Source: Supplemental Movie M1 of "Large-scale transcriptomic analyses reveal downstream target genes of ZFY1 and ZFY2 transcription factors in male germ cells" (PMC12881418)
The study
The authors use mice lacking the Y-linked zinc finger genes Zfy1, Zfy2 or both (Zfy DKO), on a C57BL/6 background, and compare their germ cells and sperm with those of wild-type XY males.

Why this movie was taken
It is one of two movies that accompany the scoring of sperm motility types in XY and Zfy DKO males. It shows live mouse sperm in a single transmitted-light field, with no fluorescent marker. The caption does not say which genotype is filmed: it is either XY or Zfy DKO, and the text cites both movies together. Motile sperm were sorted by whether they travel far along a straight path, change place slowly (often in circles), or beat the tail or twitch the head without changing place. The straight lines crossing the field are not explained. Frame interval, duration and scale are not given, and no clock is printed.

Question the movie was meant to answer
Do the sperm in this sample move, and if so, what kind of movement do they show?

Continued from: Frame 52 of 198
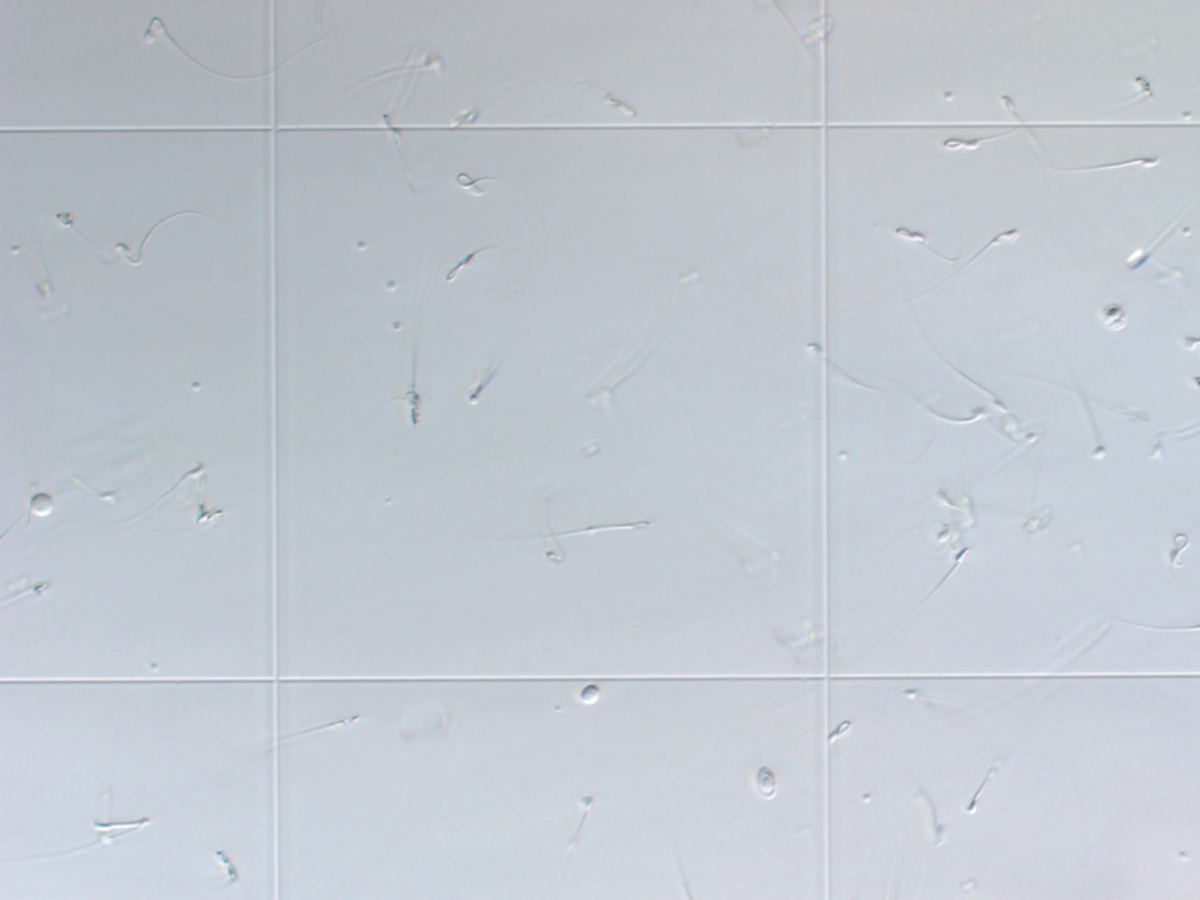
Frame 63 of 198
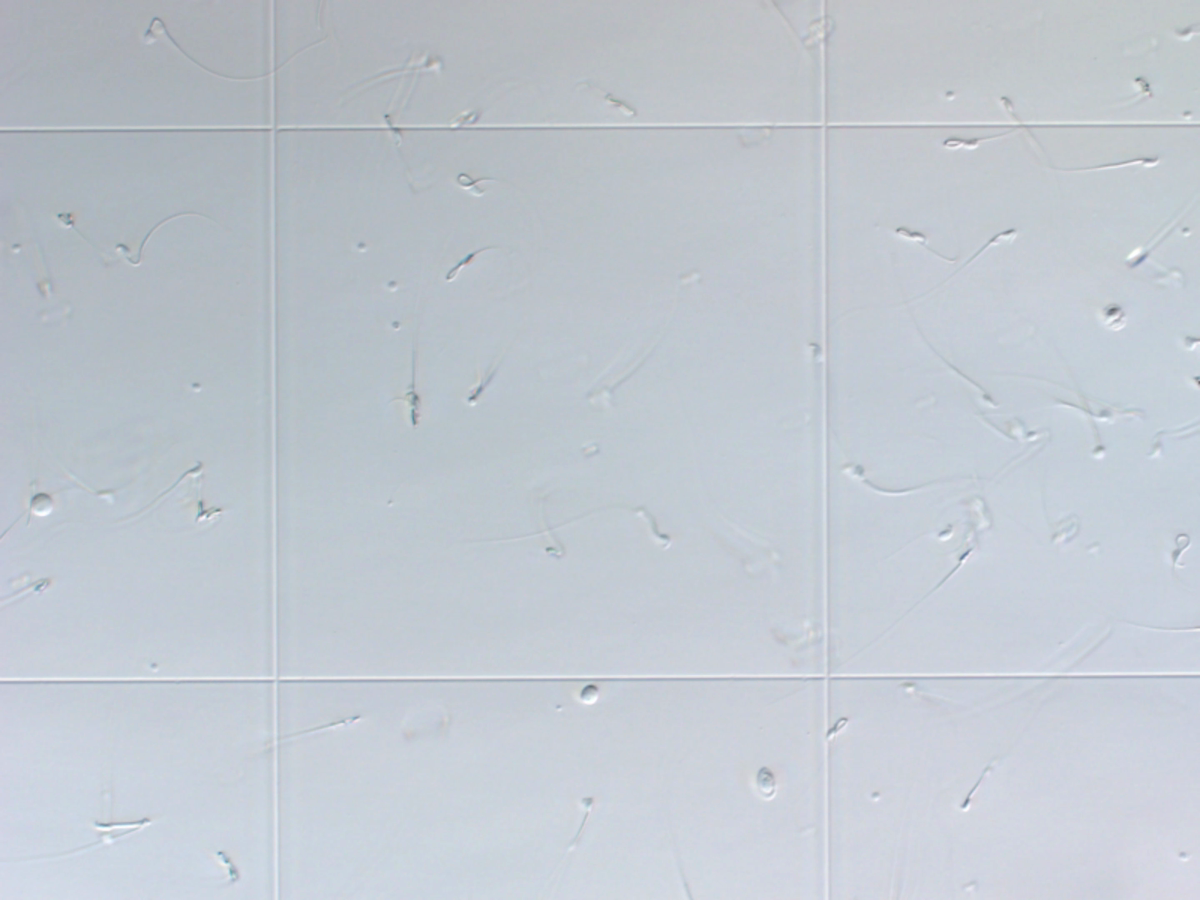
The motile sperm now show that their beats can carry them through obstacles, not just open fluid. The upper central sperm crosses the group it had reached, reversing its tail curvature as it goes, and emerges just over half a tail length ahead; contact neither stopped nor visibly captured it. The sperm heading against the others also leaves its clump, gaining roughly half a tail length, but its path bends by about 60 degrees toward the right-hand grid line. Nearby bodies shift slightly the opposite way, perhaps pushed by the tail or the fluid it drives backward.

The sperm that curved past the folded cell disappears at the lower edge, so its arc cannot be followed into a circle. The lower central sperm bends its midpiece strongly but makes little headway, again because much of its beat swings the head from side to side; surface drag may contribute.

The attached sperm's head stays put, but the whole cell has begun to pivot around it: the middle of its tail sweep turns about 40 degrees, from slanting across the right-hand square toward lying along the grid line. Tethered mouse sperm that cannot roll often spin like this around their attachment (PMC4354980); a push from the swimmer that passed it is also possible. Most looped or angled cells remain still.

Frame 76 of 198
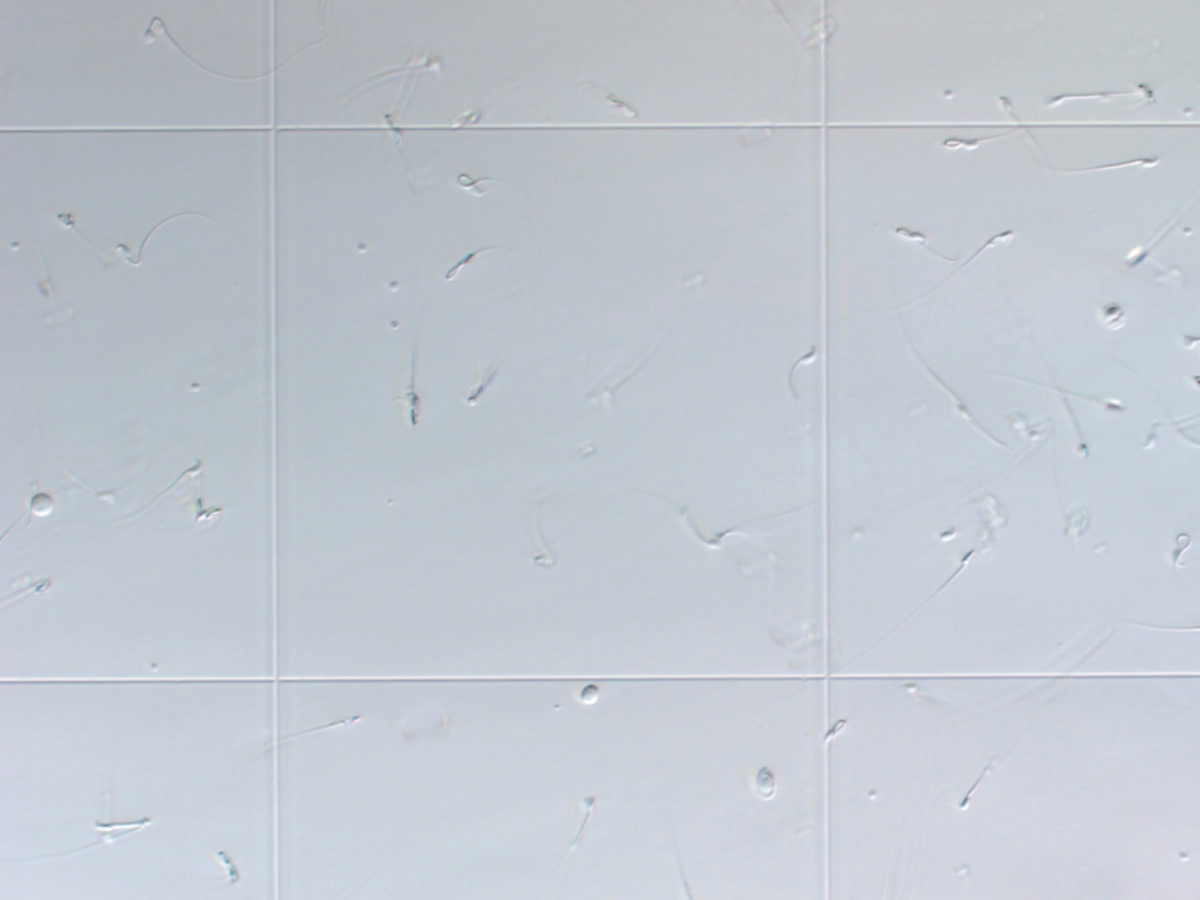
The fastest sperm is still propelling itself strongly. Once headed up and across the field, it now runs almost straight on the more level course its recent turn left it with, crossing the right-hand grid line into the central square and gaining about two-thirds of a tail length. Its path so far is bent but not a circle; an uneven beat or its earlier contacts could explain it. It meets the lower central sperm almost head-on, and both slow as their heads overlap. Collision is likely, although they could be crossing at different depths.

The upper central sperm appears to be leaving at the right edge. Two cells it passed ease slightly backward, with the movement of at least one fading, which suggests passive displacement. Another swimmer has come in at the upper right and passes a still cell, adding to the evidence for progressive motility.

The attached sperm beats to both sides while its pivot continues the same way by about another 25 degrees, so the tail now hangs along the grid line instead of reaching into the right-hand square. Its motor has not failed, and a one-way pivot suggests a lopsided beat acting on a held head. Looped cells remain still.

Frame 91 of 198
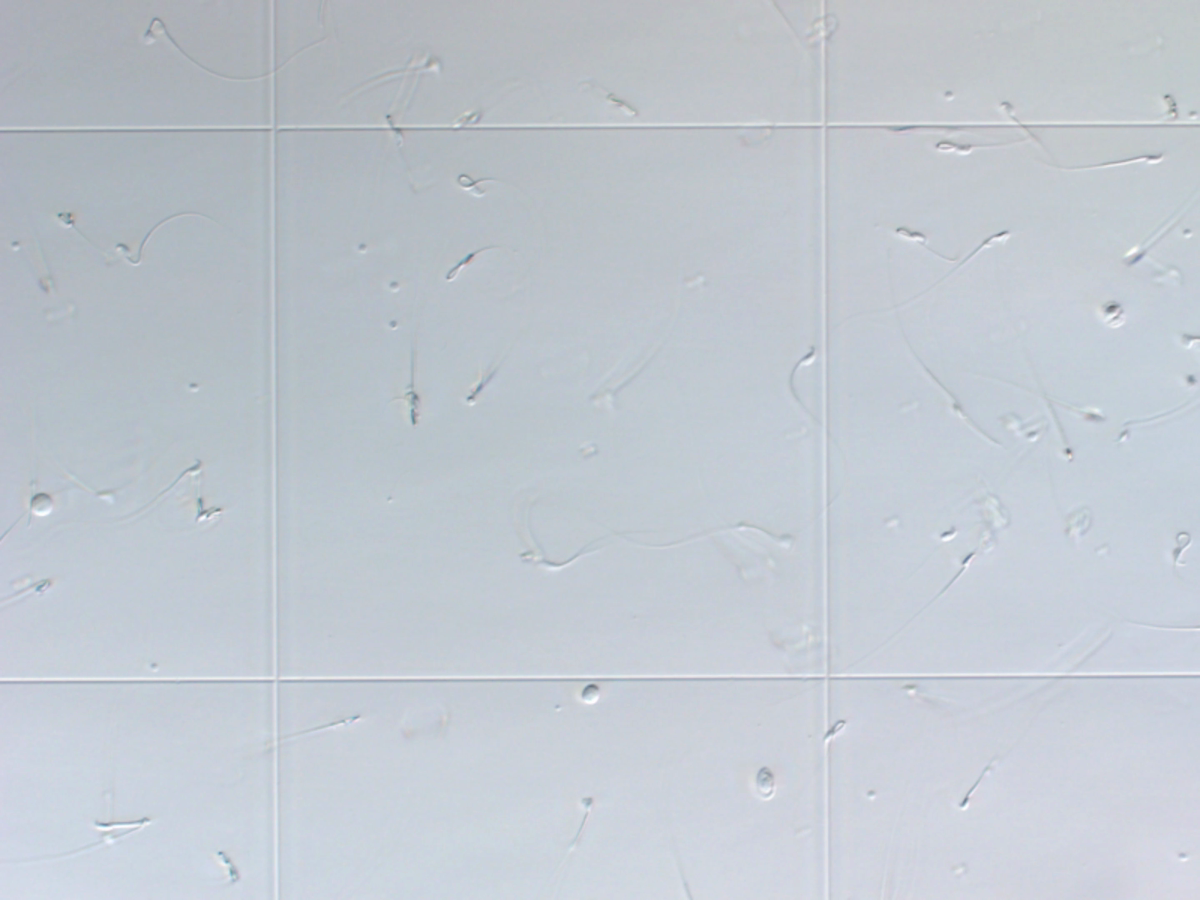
The two sperm that met head-on pass each other and keep swimming, so the encounter only slowed them briefly; they neither stuck together nor turned. They may have glanced off each other or crossed at slightly different depths. The fast sperm gains about two-thirds to three-quarters of a tail length across the central square and reaches a still, bent cell, its tail trailing in shallow curves. The lower central sperm moves the opposite way by less than half that, still spending much of its beat on head swing. The fast sperm's heading has hardly changed since its earlier turn, so whether it circles stays open.

The upper-right swimmer crosses two still cells. Its head dips against the looped one, then swings back and moves on along the grid line. The cell it passed earlier ends up displaced backward, probably pushed by the beating tail. Near the right edge, a few cells creep backward, too slowly to count as swimming.

The attached sperm keeps beating and pivots a further 20 degrees or so around its head, its tail beginning to trail into the central square. Most looped or angled cells remain still.

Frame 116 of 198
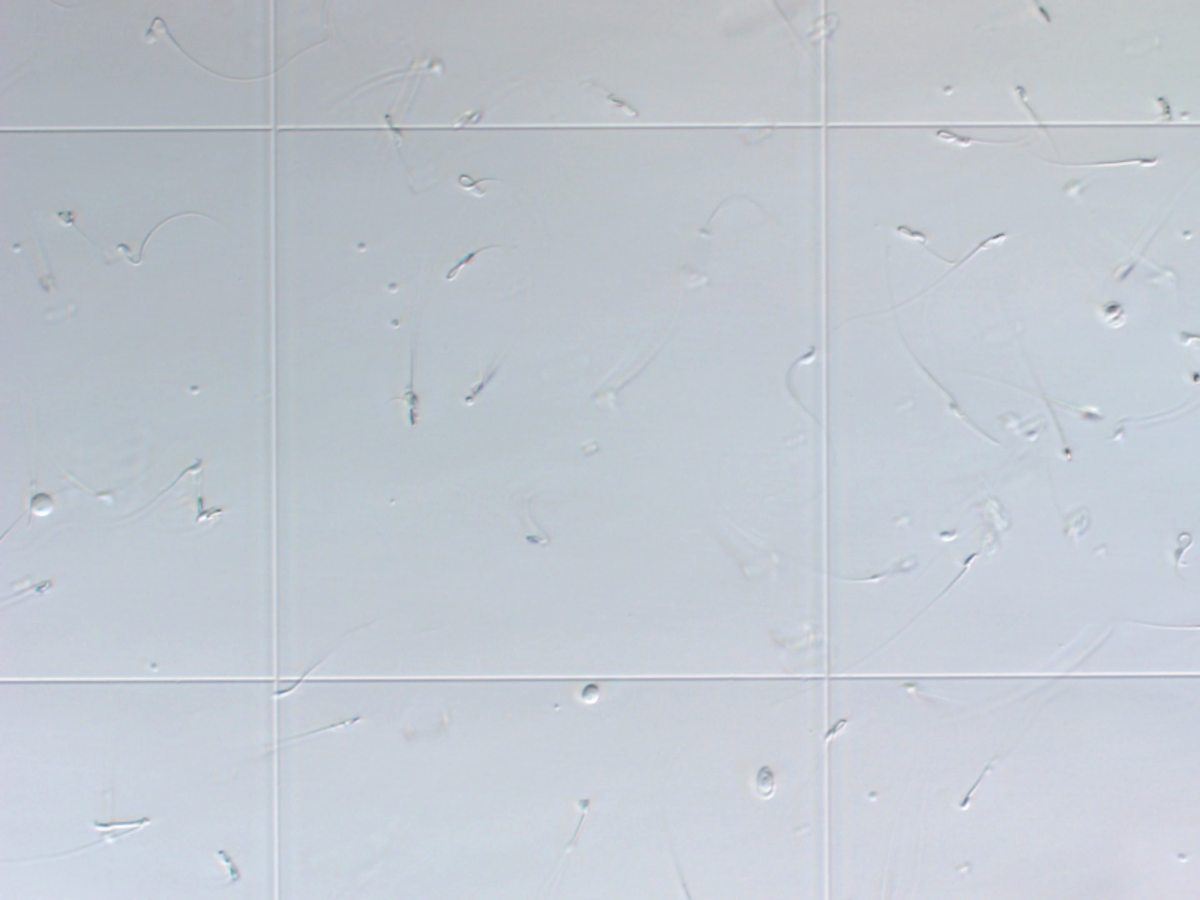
The fast sperm keeps turning its flagellar waves into thrust, and its course bends further. It brushes past the bent, still cell, which is tilted but not carried along, then covers about one and a quarter tail lengths to reach the left-hand grid line. Its heading has swung from up and across the field, through nearly level, to downward, turning the same way overall. A slight bias in the beat could produce this wide arc, though nearby glass or contacts could contribute, and it is well short of a circle.

The upper-right swimmer enters the central square, covering most of a tail length. Its head swings steeply downward, then back across, and its tail ends in a deep arch, so lateral motion slows its progress late on. The lower central sperm crosses the right-hand grid line, gaining only about half a tail length.

The attached sperm passes from bent to nearly straight and back without leaving its place, and its pivot pauses: its sweep stays centred at about the same angle. Most looped or angled cells show no propulsion.

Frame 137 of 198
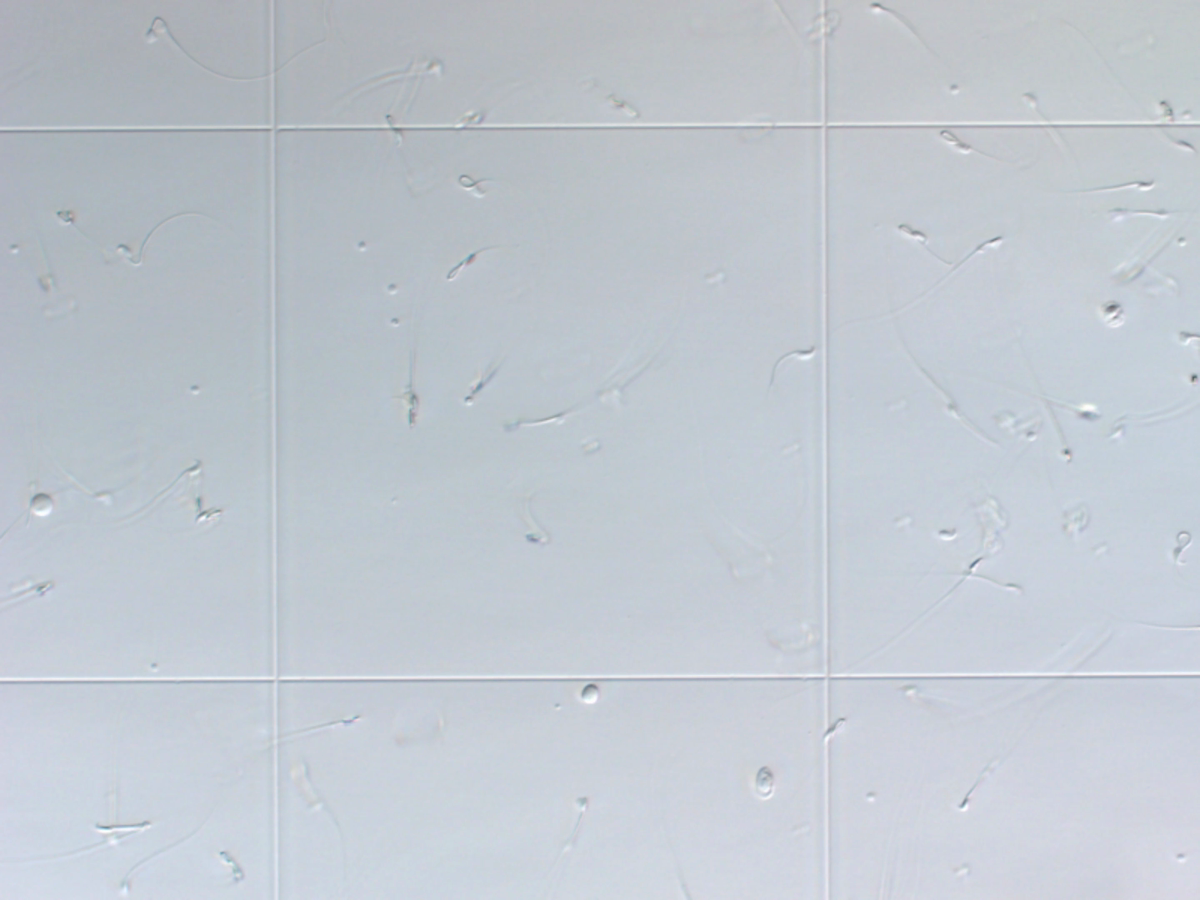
Progressive motility is now seen in more of the sample, as at least four new sperm swim in on separate headings. One appears, blurred, beside a still cell near the right edge and swims across and up to the top edge; another crosses that same area downward. Their opposite courses again exclude fluid drift. The still cell shifts as the first one's tail sweeps past and does not return, so it was probably pushed.

The fast sperm covers about one tail length beyond the grid intersection, still downward. Beneath its head swings, its heading keeps creeping the same way, about one degree per frame, so the wide one-way arc continues, though it is far from closing into a circle. The upper-right swimmer recovers from its deep arch, zigzags past a still cell and gains as much, so that bend was a normal phase of its beat. The lower central sperm gains about half that, crossing another still cell.

The attached sperm beats to both sides around its fixed head with little further pivot. Most looped cells remain still.

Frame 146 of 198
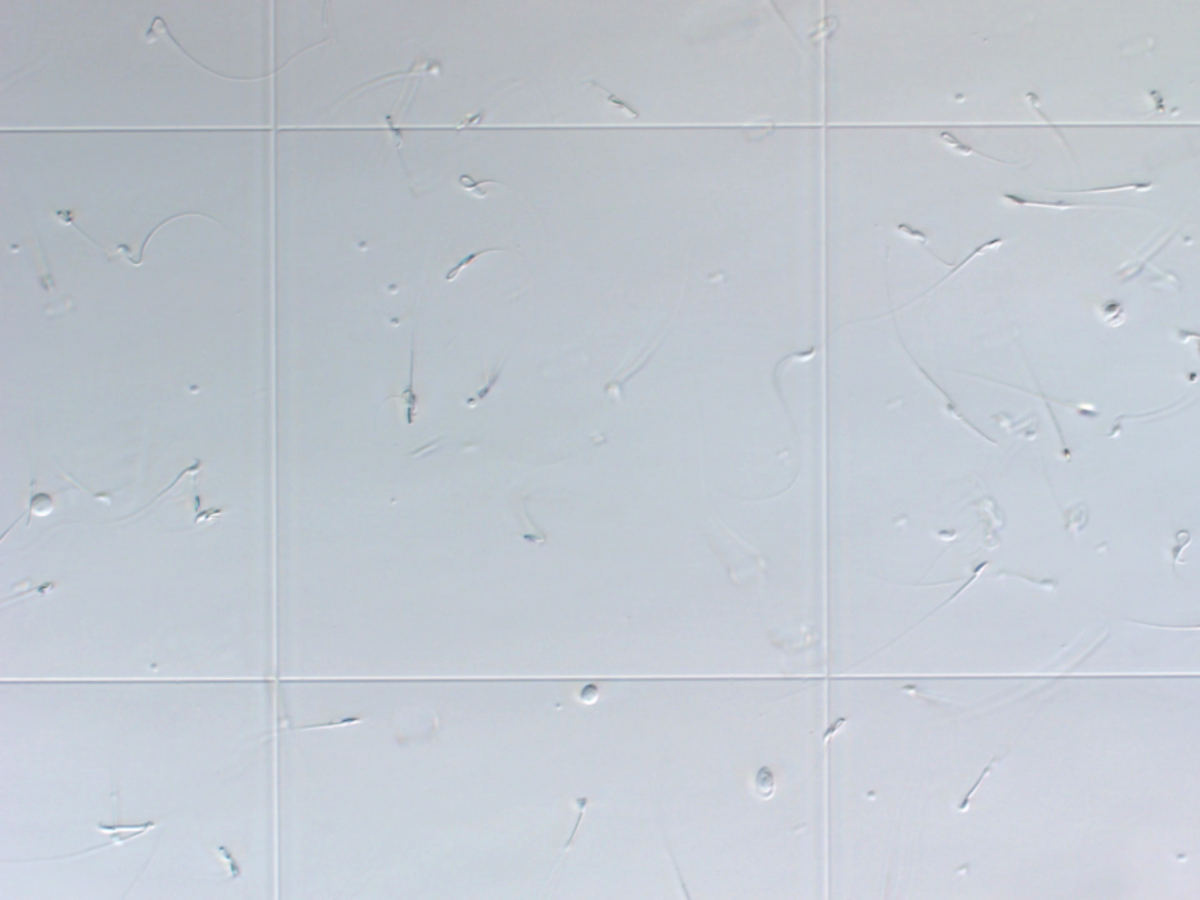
The sample keeps supplying progressive swimmers, and their differing yields come from how each beat divides between thrust and sideways swing. A sperm entering near the right edge covers nearly half a tail length across the right-hand square, its tail reshaping behind it as it slides past a straight-tailed cell that stays still. Flow would have moved both, so the difference lies in active beating. Below the central square, another climbs nearly half a tail length to the left-hand grid intersection.

The earlier upper-right swimmer gains about a third of a tail length but blurs, probably by rolling or changing depth. The lower central sperm gains only about a sixth, swinging its head as its tail clears the still cell. The fast sperm exits at the lower edge, leaving its one-way arc short of a proven circle.

The attached sperm straightens and re-arches repeatedly around its fixed head, ending in an S-shaped wave, and its pivot resumes the same way by about 20 degrees: still powered, turning in place, not travelling. Most looped cells remain still.

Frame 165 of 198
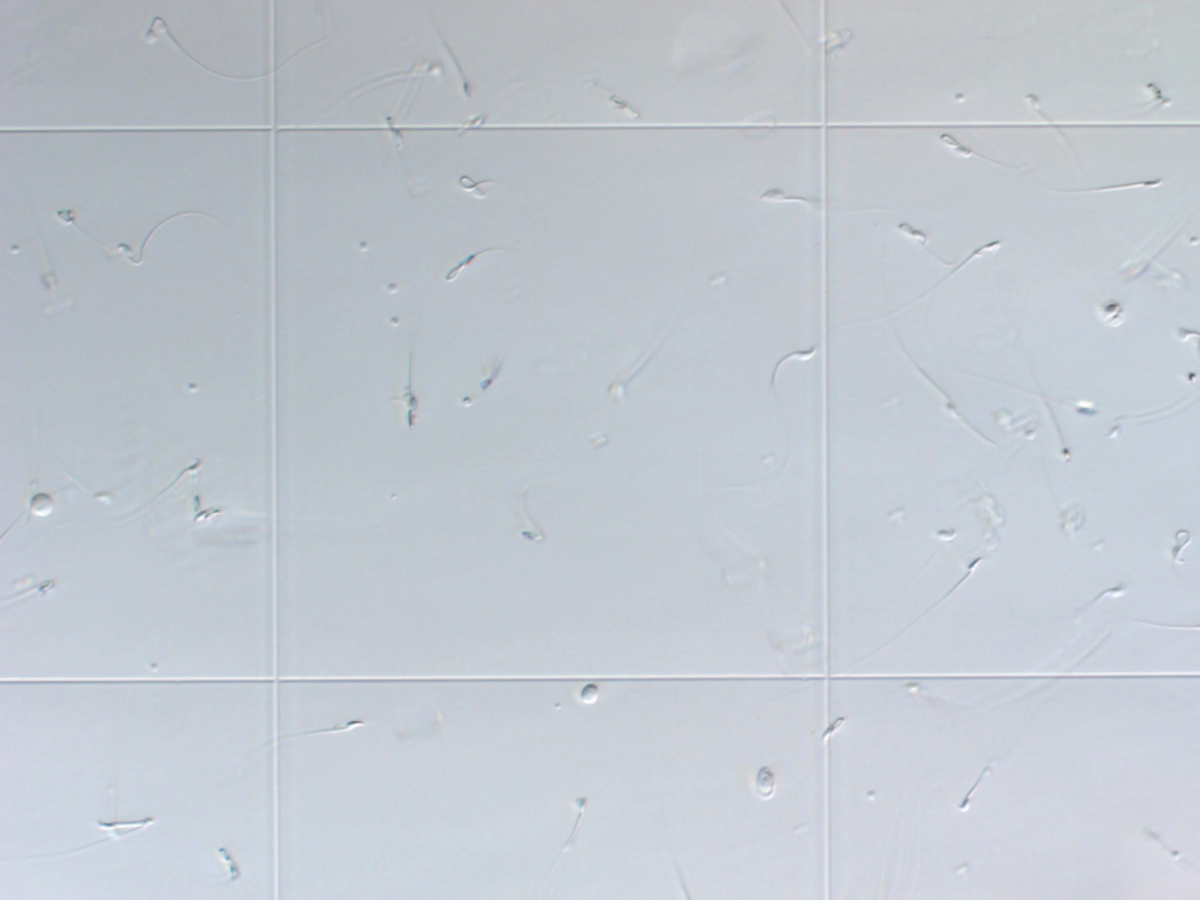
Progressive swimming continues, and the best example keeps nearly its whole beat working as forward thrust. The sperm crossing the right-hand square holds an almost level course for about one tail length, advancing steadily past still cells and over the grid line. Its head changes between broad and narrow as it goes, probably because the cell rolls; in other mouse sperm, rolling averages out a lopsided beat and keeps the path straight (PMC4354980). The straight-tailed cell it passed creeps slightly backward, so it is not quite still as I wrote, perhaps pushed by the swimmer's wake.

The lower central sperm gains only about a third of a tail length, its head dipping and swinging back up. The earlier upper-right swimmer stays blurred but appears to cross the left-hand grid line, though another blurred sperm nearby makes its identity less certain. A fresh swimmer enters from the top edge.

The attached sperm, its tail now directed mostly into the central square, passes twice from straight to deeply arched without travelling. Most looped cells show no propulsion, and no circle is completed.

